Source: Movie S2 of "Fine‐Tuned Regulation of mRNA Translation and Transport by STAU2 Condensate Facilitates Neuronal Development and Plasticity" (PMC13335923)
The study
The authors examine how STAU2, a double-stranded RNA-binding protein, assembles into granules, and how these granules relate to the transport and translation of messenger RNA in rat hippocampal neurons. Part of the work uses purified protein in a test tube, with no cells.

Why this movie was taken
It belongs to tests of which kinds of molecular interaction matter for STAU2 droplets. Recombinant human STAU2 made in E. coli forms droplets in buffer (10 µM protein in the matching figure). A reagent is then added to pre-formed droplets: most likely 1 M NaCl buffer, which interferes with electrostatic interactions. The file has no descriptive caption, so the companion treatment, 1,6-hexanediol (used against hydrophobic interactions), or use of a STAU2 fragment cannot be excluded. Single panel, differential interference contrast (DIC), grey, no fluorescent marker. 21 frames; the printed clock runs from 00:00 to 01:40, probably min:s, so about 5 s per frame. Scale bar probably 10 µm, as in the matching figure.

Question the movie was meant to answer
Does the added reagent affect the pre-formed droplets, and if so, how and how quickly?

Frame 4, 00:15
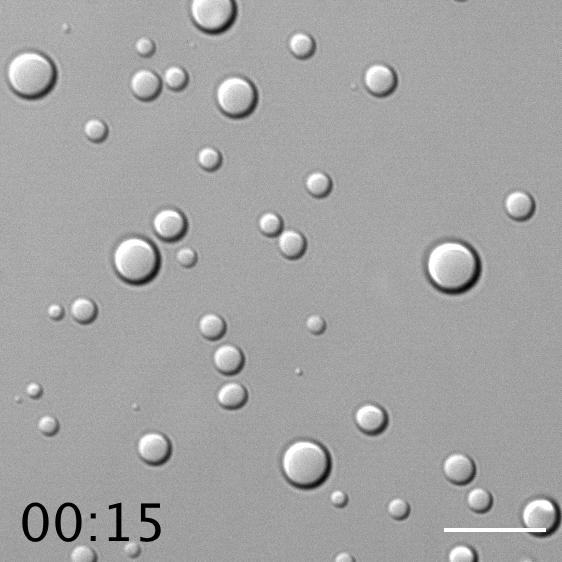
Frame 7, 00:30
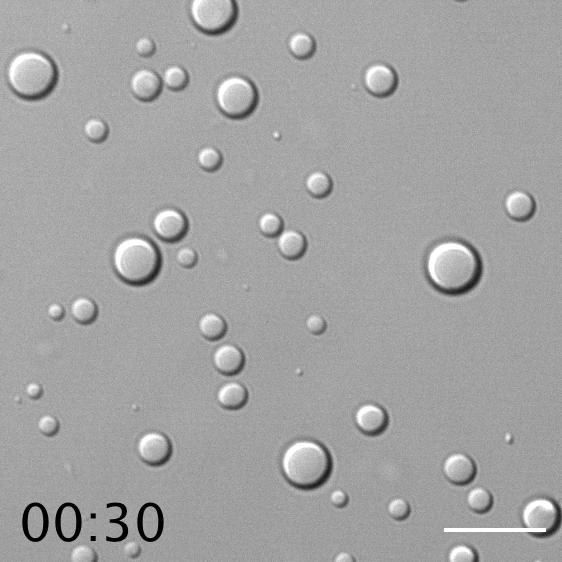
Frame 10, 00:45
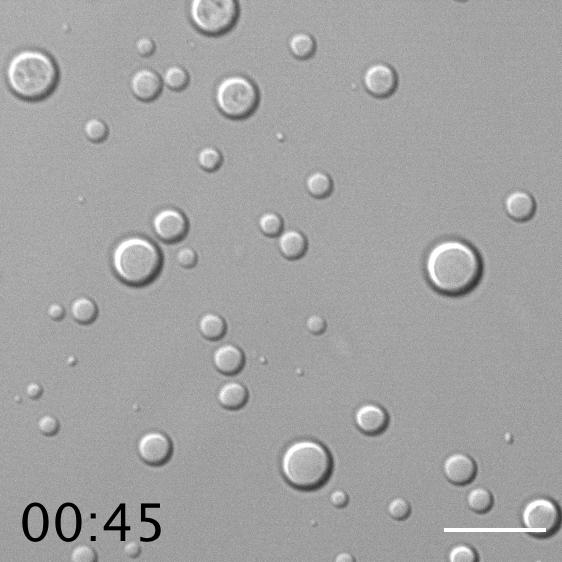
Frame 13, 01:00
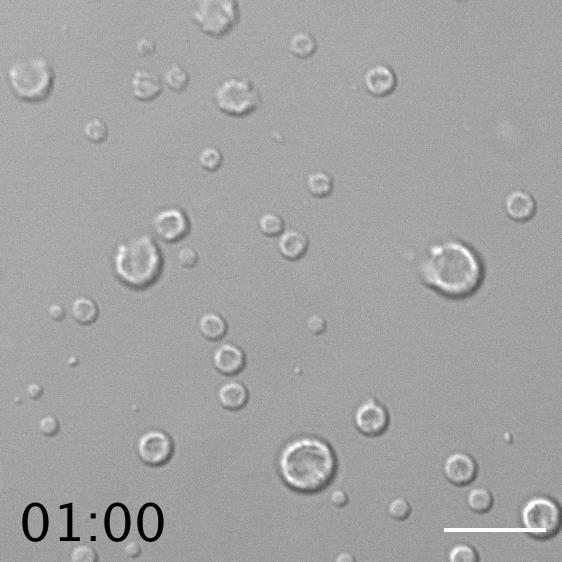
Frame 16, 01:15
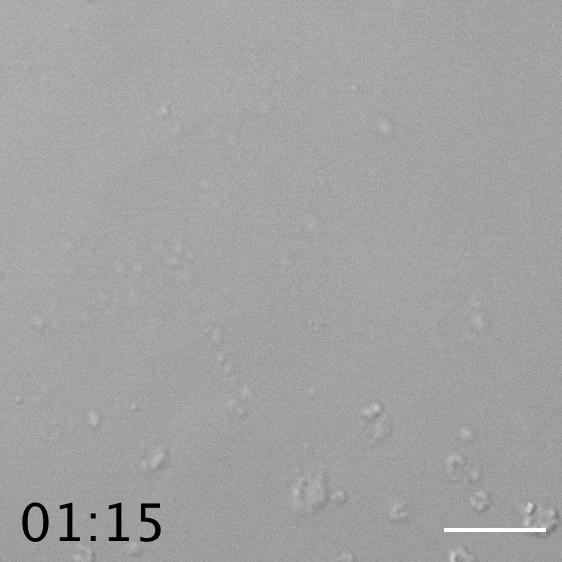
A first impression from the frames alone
STAU2 droplets demix from within, with pocket number apparently scaling with droplet size. Seen: the large droplets first develop fine texture across the whole interior (frames 10-11), which coarsens into fewer, larger pockets or a hollow with a bright rim (frames 12-13). Medium droplets, such as the oval one, tend to show one central cavity, and the smallest show no clear pockets. Inference: the dense phase becomes supersaturated with buffer and separates internally with a characteristic pocket spacing; a droplet narrower than that spacing would simply fade. This differs from the diffusion-time explanation in the notes and predicts a size cutoff. Vacuoles are known in other condensates after rapid changes in conditions, so the phenomenon is not new in itself, but here it appears to be the main dissolution route.

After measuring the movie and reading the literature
STAU2 droplets hollow out as they dissolve
When test-tube STAU2 droplets dissolve, pockets open across the interior of most droplets large enough to resolve, in both dissolution movies; whether the pockets have a fixed spacing or a droplet-size cutoff cannot be established at this resolution.

The pockets are real; their cause is not settled. STAU2 droplets stay smooth while their contrast fades for about 45 s. Then, within one or two 5 s frames, speckle spreads across the interior of the larger ones, and the texture measure rises from about 3 to 11-14. Hollows with bright rims follow, then shreds.

Texture rose clearly in 20 of 32 droplets here and 27 of 30 in the companion dissolution movie, by the paper's order hexanediol. Droplets without reagent showed no sustained texture, though 6 of 14 gave transient or early high values, probably from settling or passing objects. Drift is sub-pixel.

Two tests went against a tidy story. First, texture does not reliably precede a change at the edge: both mostly begin in the same frame (13 of 23 and 14 of 22), and in the main movie the outline was first in 7. The outline measure also responds to rim contrast, so surface wrinkling is neither shown nor excluded. Second, the proposed spacing fails as evidence. The median, 0.63 µm in both movies, lies in the range noise gives, and in the companion it grows with diameter. Pocket number rises roughly as diameter squared, which any fixed-grain texture would do. The size cutoff is untestable: real texture pasted into 1.2-1.7 µm droplets was detected in at most 28% of trials.

One result bears on mechanism. Allowing for position, larger droplets do not texture later: -0.56 +/- 0.17 and -0.36 +/- 0.15 frames per µm. Above 2.5 µm this is -0.60 +/- 0.24 and a non-significant -0.25 +/- 0.15. It argues against reagent creeping to the core. I favour, as inference, fast reagent entry with slow protein exit, possibly through an uneven gel.

The authors write that droplets 'gradually collapsed and eventually dispersed'. Supplementary Fig. S2C has only before-and-after stills, and main Figure 3 could not be opened. Vacuoles followed by enlargement, fragmentation and dissolution are known in fuelled peptide-RNA coacervates, and void number rising with condensate size in cooled RNA condensates. What is left is a new protein and two reagents with one visible route. The deciding test is confocal sectioning of labelled STAU2 with a controlled reagent ramp and sub-second frames.

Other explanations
Overlapping explanations; likelihoods do not sum to one.
1. Characteristic spacing. For: count scales with droplet area in both movies. Against: median spacing is 0.63 µm in both, but noise in the same detector gives 0.53-1.03 µm; area scaling follows from any texture of fixed grain; in the companion spacing rises with diameter (rho 0.68, p 0.004), toward the reader's own refutation, while in the main movie rho is 0.30, p 0.24. About 20%.
2. Real size cutoff. Texture pasted at half strength was detected in 62-93% of trials in three droplets of 2.6-2.8 µm but 0-28% at 1.2-1.7 µm. Absence in small droplets is uninformative. About 20%.
3. Uneven dissolution of a partly gelled network. For: angular shreds, frames 13-15. No rheology or ageing test in these movies. About 35%.
4. Pitting or wrinkling of the surface. For: wide-field DIC in one plane; outline shifts in the same frame as texture in most droplets. Against: by eye, bright-rimmed central hollows. About 25%.
5. Reagent slowly reaching the core. Against: larger droplets do not lag. About 10%.
6. Optical artefact (index matching, focus, drift). Against: sub-pixel drift, droplet-by-droplet onset, physical fragmentation. About 3%, though index matching may contribute to the early smooth fade.

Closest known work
PMC7560875 (opened), nearest in sequence: fuel-driven peptide-RNA coacervates form one or more vacuoles that grow or fuse, the droplet enlarges, loses roundness, fragments and dissolves. Same: the visible route. Differs: RNA and peptide, chemical decay over minutes.
PMC13159163 (opened), nearest in scaling: voids nucleate in cooled poly-rA condensates; larger ones form more, and the critical size falls with faster cooling. Same: the number rule and rate-dependent cutoff the reader predicts. Differs: RNA, temperature, condensates that densify.
PMC9400878 (opened): vacuoles precede decay in the same class of fuelled droplets.
PMC10275875 (opened): enzyme-driven vacuoles in DNA droplets; says vacuoles in other systems typically follow bulk changes in conditions.
PMC11082165 (opened): droplets swim toward dissolving conditions; passages read did not describe vacuoles.
Abstract only, not opened: PMC4756681, PMC10582082.
Left as new: the same route in single-protein STAU2 droplets under two different reagents. No other STAU dissolution paper appeared in one search.

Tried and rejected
Spacing as an intrinsic length: rejected, noise gives the same range. Count scaling as evidence for it: weak, any fixed-grain texture does this. Size cutoff: untestable after the paste test. Texture strictly before outline change: tested and not supported. Large droplets first: sign holds in both movies, but not significant in the companion above 2.5 µm. Autocorrelation half-width failed, so only zero crossings were used. Halo swelling was much smaller by steepest edge. The first onset window grew with droplet size and was replaced by a fixed 5 px radius. The first segmentation included clutter and was replaced. Main Figure 3 could not be opened.

